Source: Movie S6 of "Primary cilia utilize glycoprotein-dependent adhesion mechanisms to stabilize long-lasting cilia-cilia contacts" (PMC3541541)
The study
The authors examine whether primary cilia of neighbouring mammalian cells physically touch, using mouse tissues and cultured MDCK (dog kidney epithelial) cells, and ask what kind of molecules might be involved.

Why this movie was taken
Integrins and cadherins need calcium, so calcium was removed with 2 mM EGTA in calcium-free Hanks solution. Live, filter-grown MDCK cells whose cilia were already in contact were located, moved to this solution, found again and filmed at 37°C as confocal z stacks; frames appear to be maximum projections. Single greyscale panel. The fluorescent marker is not stated for this movie; the paper's live lines express tubulin-GFP or Smoothened tagged with YFP or CFP. The printed clock runs 00:00 to 02:06, read here as hours:minutes, 13 frames, so about 10 min apart. Whether 00:00 is exactly when EGTA was added is not stated. No scale bar in the frames.

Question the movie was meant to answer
What happens to the cell layer, and to contacts between cilia, when calcium is chelated?

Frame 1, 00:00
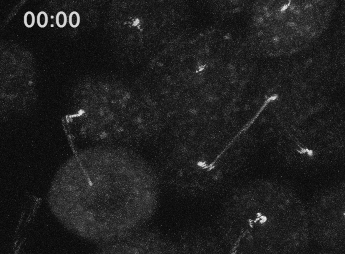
Each MDCK cell in this epithelial sheet normally carries one primary cilium, a non-motile, microtubule-based antenna anchored by a basal body at the apical surface, which senses flow and signals. Below the cilia, E-cadherin needs extracellular calcium to hold neighbours together at their lateral junctions, and integrins need divalent cations to grip the substrate. EGTA should therefore loosen the sheet; the test is whether cilium-to-cilium contacts fail too, as expected if cadherins or integrins hold them.

At the first time point several cilia already appear joined. A long, straight process spans two bright, separated ends, probably the cilia of two cells stretched between their bases. To its left, a short bright cilium meets a long, thin one at a sharp angle, and the thin one ends over a rounded cell. Other cilia look short and ragged, plausibly because they stand upright and sway between z slices; the smoothness of the long bridge suggests it is held at both ends. A projection discards height, so crossing alone could mimic contact.

The cell bodies show only as faint haze, some as rounded patches with dark space between. Their borders are unlabelled, so this could be doming or early rounding, and I cannot tell whether junctions have begun to open.

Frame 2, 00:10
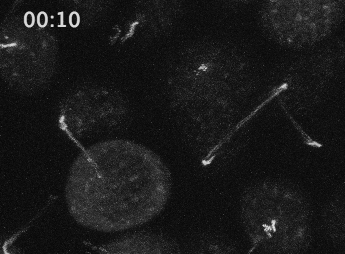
The sheet is beginning to come apart into individual cells, yet the ciliary contacts hold. Several cell bodies now look rounder and more sharply outlined, with wider dark space between them. The cell above the large round one also shifts against the movement of most others, so this is not just stage drift. Failing E-cadherin adhesion would do this, letting cortical actomyosin tension pull each cell inward, though the junctions themselves are unlabelled.

The long ciliary bridge still joins its two ends, which now lie roughly a tenth farther apart. It stays straight, as expected if the separating cells pull on it; overlapping cilia could also slide along each other, or the bridge may have tilted flatter. The angled pair still meets, but its sharp bend has opened almost straight, probably because its bases were repositioned.

Near the bridge's upper end, a formerly short-looking cilium now extends a thin process toward it. It probably tipped over rather than grew, and contact is unproven.

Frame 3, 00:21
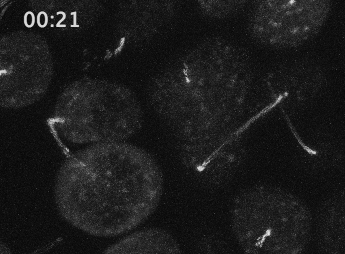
The cells keep rounding up as the layer loosens, and the ciliary contacts still outlast this change. The upper-left cell and the cell above the large round one now have fuller, crisper outlines, and faint domes appear near both ends of the bridge, as if more cell tops are rising into the imaged volume. Weakened cadherin junctions under cortical tension would explain this. The cell above the large one now nearly abuts it in projection, so dark space around these domes is not a reliable measure of separation.

The long bridge stays continuous and lengthens only slightly. The third cilium bows and now meets it close to the upper end, and a faint strand carries on along the same line on the far side. The third cilium's tip therefore probably lies across the bridge rather than stopping short of it, which brings the two shafts close enough to stick, although they could still be passing at different heights.

The angled pair bends sharply again as its short, bright arm swings across the rounding cell. The earlier straightening was therefore not lasting; the join probably acts as a flexible hinge between moving bases, although a single bent cilium could look similar.

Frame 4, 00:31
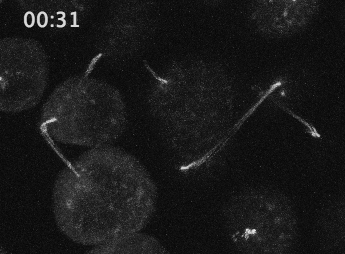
The cells keep shifting relative to one another while the ciliary contacts hold, so the joins are now probably under more strain. The ends of the long bridge lie about an eighth farther apart, mostly because its lower end moved away, yet it stays continuous with gentle curves near both ends. Its lower half looks faintly double, which would fit two cilia lying side by side and sliding, although movement between z slices could mimic this.

The angled pair keeps its sharp hinge. Its long arm is straighter as the large round cell shifts away from the cell above, which supports a flexible join under load. The third cilium has also lost its bow and points at the bridge a little below the upper end, with a faint fragment still showing on the far side. It probably still lies across the bridge; real adhesion remains unproven.

Two other cilia now look smoother and longer, probably tilted by their moving cells, without touching each other. The faint domes I noted near the bridge's ends have faded, so they were weak evidence for rising cell tops.

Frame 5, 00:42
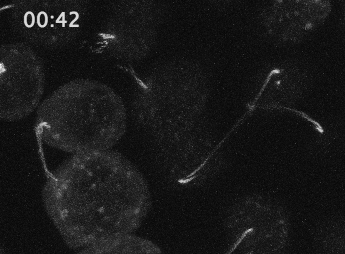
The long bridge between the shifting cells lengthens again and still holds. Its ends lie roughly another 15% farther apart in projection, and its middle has become thinner and fainter without breaking. Growth is unlikely to explain this in ten minutes. The separating cells may be drawing two overlapping cilia past each other, so that less of their length overlaps, which fits the faint doubling I saw earlier. Flattening is a real alternative: joined cilia in an untreated layer from this study stand up as arches, and an arch pulled or tipped flatter would also look longer from above.

The third cilium now joins the bridge about a third of the way down from its upper end, so the crossing has slid away from the end where it lay before. A small bright spot marks the meeting point, and the bridge kinks slightly toward the third cilium. A persistent spot also marks a three-cilium junction in untreated cells from this study, which strengthens the case for a real contact, but chance crossing in projection remains possible.

The angled pair stays joined, but its hinge has curled into a hook and its long arm now bends near the large cell, so this contact is probably slackening as its cells shift. Elsewhere, the cilium on the lower-right cell changes from a clump to a straight process, probably by tipping over.

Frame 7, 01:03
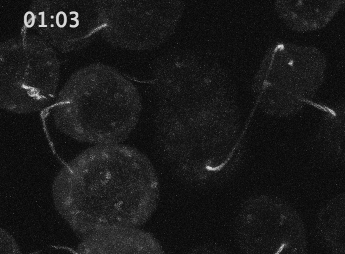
The cells continue to round up and separate, but the two main ciliary joins survive. A rounded cell now shows clearly near the bridge's upper end, beside other smooth, isolated outlines, as expected when cadherin adhesion no longer resists cortical tension.

The long bridge's ends scarcely move farther apart, yet its path first lengthens by about a tenth as it is drawn sideways into a sharper kink, then shrinks back while its lower half bows. The pull has probably eased, although tilt could shorten it in projection.

The third cilium is what pulls straight as the bridge kinks toward it, strong evidence that it was mechanically attached. Its distal half then disappears and the kink relaxes, leaving a spot on the bridge, so it probably let go, unless the rounded cell's haze hides a faint remnant.

The angled pair is drawn out again: both arms extend as their bases separate, and the join becomes a small triangle, suggesting two overlapping tips. Other cilia swing or straighten without a visible partner.

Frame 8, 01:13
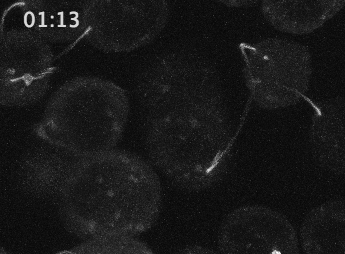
The loosened cells move substantially against one another, and both main ciliary joins still appear to hold. The angled pair dims strongly but does not disappear: its triangular knot and short arm remain faintly visible on the edge of the upper partner cell, with a weak line running from the knot toward the large round cell. A diffuse haze appears beside them while the bridge's cilia stay bright, so this is probably a local loss of focus rather than separation. The neighbouring clumped cilium opens into a separate process with a triangular knot of its own, and a straight cilium from the next cell points toward its tip.

The long bridge survives a large swing of its upper end. Its ends sit about a tenth closer, its upper end folds into a sharp hook, and two strands separate visibly near its lower end. This supports overlapping cilia with slack in the join, rather than one continuous process.

My earlier suggestion that the third cilium let go now looks less secure: a faint extension again points toward the spot on the bridge, although a gap remains and the rounded cell's haze could hide a thin link.

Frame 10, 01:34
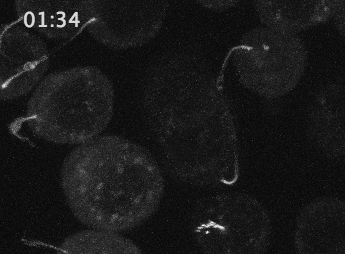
The loosened cells keep rounding, but at least one cilium-to-cilium contact and probably others persist more than 90 minutes into the recording, so calcium-dependent adhesion looks unnecessary for maintaining them.

The angled pair is sharp again beside the upper partner cell, its arms meeting at a triangular knot, and at 01:24 its long arm still reaches the edge of the large round cell as a thin line. By 01:34 that arm has shortened and turned wavy, ending in dark space as the knot widens. The link to the large cell has therefore been lost from view and the arm has lost tension. Its far base may have released, or may lie outside the imaged volume.

The neighbouring knot now lies on a nearly straight line between two cells, probably a second bridge of overlapping cilia.

The long bridge remains traceable, though its middle is very faint. It follows a path about a quarter longer than the straight distance between its ends, so it is slack, and its bright spot travels with it. The third cilium curls back and then vanishes while the bridge swings away, supporting detachment. The lower-right cilium stays ragged, as expected if free to sway.

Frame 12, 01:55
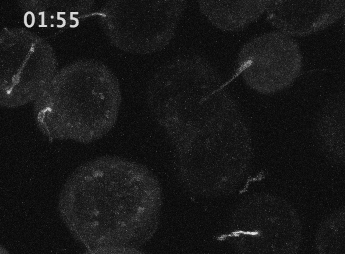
The long bridge finally fails, more than 100 minutes into the recording. It first loses its slack and runs nearly straight between its two cells, still continuous but faintest toward the lower end, then within about ten minutes becomes two separate processes. The upper cilium swings round to point away, tapering to a faint tail, while a short, ragged one remains near the lower end. This strongly supports two overlapping cilia whose contact slipped or tore, and the raggedness fits a cilium now free to sway.

The cause is not settled. The straightening suggests tension, and in a companion movie with the reducing agent DTT a joined arch also becomes taut before it is lost. However, the ends lie no farther apart here than over the previous half hour, and were farther apart at 00:42, so extra stretch is not visible in projection. Gradual weakening of the contact, with or without calcium's involvement, remains possible.

The cells keep pulling apart unevenly: the large round cell clears its upper neighbour but stays drawn toward the cell below, probably through residual attachment.

The angled pair's knot and short tail now travel with the upper partner cell, supporting loss of the far anchor. The second bridge kinks, then its knotted arm swings away from the straight line. Any remaining thread is too faint to confirm.

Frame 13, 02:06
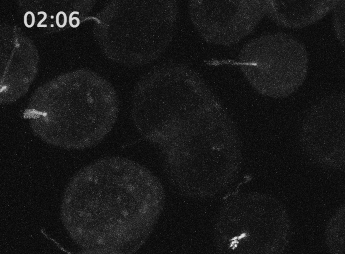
Many of the cells are now rounded and separate, and the cilia whose contacts failed behave as free antennae. A dark gap opens between the upper-left cell and the angled pair's upper partner. Not every cell has come free: the two central cells still touch or overlap, and the large round cell still narrows onto the cell below, which has slipped almost out of the field, so release there cannot be judged.

The long bridge does not re-form. Its upper cilium swings about its bright base, and its far end now looks frayed; the lower remnant stays separate. The angled pair's hook and tail become a short brush with a sharp base, as expected of a single cilium anchored at its basal body while its free tip moves between z slices. Contact there is probably lost, although the tail may only be out of view.

The thin, straight process over the upper-left cell is the knotted arm of the second bridge. It still carries a bright spot far from its base, with a faint tail running on past the spot, and the partner cell's cilium remains curved toward it. Whether they still touch is hidden, so this contact may have survived. Overall, contacts outlasted much of the layer's loosening, which argues against a simple need for calcium-dependent adhesion.

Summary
Each MDCK cell carries one primary cilium, anchored by its basal body, and cadherin junctions hold the cell bodies together. One large cell was already round at 00:00; after that, dark space between cell outlines widened by 00:10, more cells were rounded by 00:21, and rounding was widespread by 01:03, with many cells separate by 02:06. Junctions were unlabelled, but MDCK junctions are known to come apart within an hour of calcium depletion, with contractile actin rings implicated in related epithelial cells (PMC1444913), so loss of cadherin adhesion under cortical tension probably explains this.

Cilium-to-cilium joins outlasted much of the loosening. The long bridge's ends moved almost half as far apart again by 00:42. It was slack from 01:13 to 01:34, ran nearly straight at 01:45 and had split into two cilia by 01:55. The angled pair swung like a hinge, dimmed at 01:13 without clearly separating, still reached the large round cell at 01:24, and had lost that link from view by 01:34; by 02:06 it was a single short brush. A third cilium probably lay across the bridge from 00:21, pulled on it around 00:42–00:52, then detached. A second bridge, clear by 01:24–01:34, kinked later and may have survived. Mechanical pull probably contributed to the failures, but was not measured.

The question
The layer loosens into rounded cells, while at least one contact between cilia persists for about 105 minutes. The movie answers this partly. Comparing 00:00, 00:21 and 01:03 shows rounding with both main joins intact; 01:45 still shows the long bridge continuous; 01:55 shows it separated. This argues against a continuous need for calcium-dependent cadherins to maintain contact. Integrins are excluded less firmly, because magnesium alone can support integrin adhesion (PMC4094514) and its level here is not stated. Slow weakening is also possible: most contacts followed in untreated cells lasted two hours, and over half up to 20 hours or longer (PMC3541542). A calcium requirement for forming contacts is not tested. There is no matched untreated movie of these cells, EGTA timing is uncertain, few contacts were followed, and projections can make crossing look like attachment. The molecule responsible is not identified.

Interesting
1. The long bridge lengthened, showed two strands near one end (01:13), and later split in two. Adhesion may run along overlapping shafts that slide. Moderately sure about overlap, since joined cilia in an untreated movie of this study also show doubled shafts; less sure about sliding, because joined cilia can form tall arches that would look longer when flattened. Mixing cells with differently coloured cilia and measuring overlap in three dimensions would test this.

2. The third cilium crossed the bridge near its upper end at 00:21, met it a third of the way down by 00:42, kinked it and later let go. A crossing may slide along a partner and become adhesive, or an existing contact may slide, without calcium. Fairly sure it pulled, unsure the contact was new. Bringing separate, differently coloured cilia together in EGTA, with faster volumetric imaging, would test this.

3. Knots marked several joins, and the freed cilia had frayed-looking ends (02:06). Untreated contacts in this study also carry bright spots for hours, so knots are probably a normal feature of the contact rather than a product of EGTA. Their nature, looped tips, membrane tethers or adhesive patches, is unknown; fraying may only be motion between slices. Membrane and axoneme labels, rapid imaging and correlative electron microscopy would distinguish these.

